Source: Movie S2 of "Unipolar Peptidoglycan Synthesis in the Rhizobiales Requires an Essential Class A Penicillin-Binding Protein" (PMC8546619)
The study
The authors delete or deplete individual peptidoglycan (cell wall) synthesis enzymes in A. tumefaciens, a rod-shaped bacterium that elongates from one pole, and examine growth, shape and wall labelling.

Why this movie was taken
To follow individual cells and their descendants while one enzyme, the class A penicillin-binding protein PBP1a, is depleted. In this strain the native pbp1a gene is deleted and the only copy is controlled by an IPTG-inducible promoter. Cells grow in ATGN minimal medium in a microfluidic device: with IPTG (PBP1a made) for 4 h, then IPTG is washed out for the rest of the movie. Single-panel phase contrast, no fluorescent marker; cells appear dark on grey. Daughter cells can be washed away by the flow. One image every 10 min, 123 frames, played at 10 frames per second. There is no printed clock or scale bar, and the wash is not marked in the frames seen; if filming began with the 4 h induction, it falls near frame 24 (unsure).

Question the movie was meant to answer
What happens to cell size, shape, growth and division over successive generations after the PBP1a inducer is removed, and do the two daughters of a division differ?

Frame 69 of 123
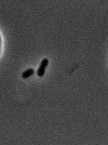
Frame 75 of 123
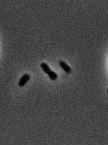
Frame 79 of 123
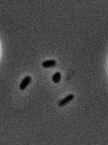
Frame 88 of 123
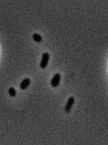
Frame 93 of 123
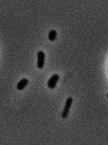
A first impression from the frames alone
Cells stay in the field much more often late in the movie, suggesting stronger surface adhesion as depletion proceeds. Seen: the first three divisions (by 120, 260 and 390 min) each leave one cell, and the sister is gone by the next image. From the fourth division (570 min) a daughter that does not share the tethered pole stays for hours. From about 720 min outside cells appear, and several settle beside the lineage and grow there. The field goes from one cell to about eight. Known: A. tumefaciens attaches by a polar polysaccharide adhesin, and normally the old-pole sibling stays. Inference: low PBP1a or disturbed polar growth may raise adhesin output, allow adhesin at extra poles, or reduce motility. That would be a response separate from the shape defect. Simpler alternatives are more cells upstream, slower flow, or unseparated and stout cells catching more easily. Some late daughters are still lost (by 880 and 1010 min).

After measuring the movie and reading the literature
Bacteria accumulate late, but stronger sticking is unproven
In this one movie more bacteria stay in or drift into view after a wall-building enzyme is switched off (4 of 8 late divisions keep the second daughter against 0 of 3 early ones), but the numbers are too few, and flow, crowding and cell shape too poorly controlled, to show that the cells became stickier.

The tests that would decide this, an induced chamber, measured flow, adhesin staining and a swimming record, do not exist for this movie, so any cause is untested.

An Agrobacterium cell held by its old pole buds daughters into the liquid (PMC4018554). The reader proposed that losing PBP1a makes cells stick better. In this single field one cell is present to frame 57 and nine objects at 123. The crowding mixes retained daughters, settled immigrants, and pairs that never separate.

Of 11 divisions, the second daughter stayed in 0 of 3 early and 4 of 8 late ones (p=0.24), one late case being censored. One early loss coincides with the flush that removed the inducer. The authors state that across twelve cells the new-pole daughter rarely washed away before measurement, so three early losses are not a clear baseline. About seven arrivals, all after frame 65, exceed a constant rate (p about 0.005) but not clearly one following population growth (p about 0.14, a check, assumed curve).

Sisters of narrow mothers stayed in 0 of 5 cases, of wide mothers in 3 of 5 or 4 of 6 (p=0.17 or 0.06). The slim immigrant lost two sisters while wider neighbours had kept theirs, then kept one as it began to widen. This hints at a cell-intrinsic effect, but the split was chosen afterwards and two wide cells lost sisters.

Swinging gives no consistent sign of stronger anchoring. The founder firmed from 27 to 2 degrees rms by frames 27-39, while normal in width, but turned 63 degrees at frame 75. It still pivoted about one old pole then and at 87, so I see no second sticky end in that cell. The top settled cell was steady at once; the wide edge cell kept swinging (19-24 degrees). These last measurements refute my earlier idea that firmness simply follows settling time. Several cells turning together at frame 87 suggests disturbed flow.

The source paper shows this lineage in Fig S4A without discussing retention; Figs 1, 3 and S1 do not score attachment. The nearest study, PMC9731437, finds flagellar genes down at 6 h of depletion, succinoglycan up and ChvG-ChvI active, near the first kept daughter at about 5.3 h. Loss of swimming is thus a plausible, untested contributor. Derepressing the same pathway by losing ExoR lowers attachment, indirect evidence against more adhesin.

Accumulation is seen. Increased retention is unproven, and stronger adhesion is not supported. What remains new is one small, uncontrolled trend.

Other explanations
1. More adhesin or extra adhesive poles through depletion (about 15%). For: D4 and D5 daughters stay for hours; the wide top cell is steady on arrival; mother width and retention go the expected way (3/5 or 4/6 against 0/5, not significant). Against: founder turns still pivot on one old pole at 75 and 87; founder anchoring firmed at normal width (27-39); D4's daughter shifted about 10 px at 58 and was back at 59; the edge cell swings throughout. ExoR loss, which derepresses ChvG-ChvI, reduces attachment in this species (PMC4018554); PBP1a depletion activates ChvG-ChvI but without ExoR breakdown (PMC9731437), so this is indirect. Test needed: adhesin stain; not available.
2. Lower or changing flow (about 15%). For: joint turns; flow unrecorded; all retention is late. Against: Methods say normal pressure for the last 20 h; the slim immigrant lost sisters at 88 and 99 after wider neighbours kept theirs, though local flow may differ.
3. Succinoglycan (about 10%). Overproduced on depletion, but spreads cells on pads, and A. tumefaciens biofilm does not need it.
4. Trapping of wide cells by the chamber (part of the main account). For: the same width trend. Against: the edge cell and two lost sisters; ceiling height unknown.

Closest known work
Nearest: PMC9731437 (opened). Same: PBP1a depletion changes surface behaviour from about 6 h, with flagellar genes down, succinoglycan up, ChvG-ChvI active. Differs: agar pads, spreading rather than retention, no flow; I found no attachment assay in the passages read. Left as new: only the uncontrolled 4/8 against 0/3 retention in one flow chamber field.
PMC4018554 (opened): mother held by polar adhesin buds daughters into the medium; exoR mutants attach poorly. Differs: no PBP1a.
PMC5686542 (abstract only): PopZ loss gives ectopic growth poles; abstract says nothing on retention.
PMC8546619 (source, opened).

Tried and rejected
Spliced frames: none. Drift as the source of new cells: debris nearly still over frames 57-81 while cells appear within one frame. General firming with settling time: put forward in my first draft, withdrawn after a check (founder loosens at 75, top cell steady at once, edge cell never firms). General width threshold: two lost sisters and the swinging edge cell go against it. Kept I3 daughter: 54 deg turn on its first frame, then median 0.6 deg, compatible with any account. Complete loss of flow: sisters still leave late. Other movies: no use as controls. Literature on wall inhibition raising attachment, or CellASIC trapping by width: nothing directly relevant found.

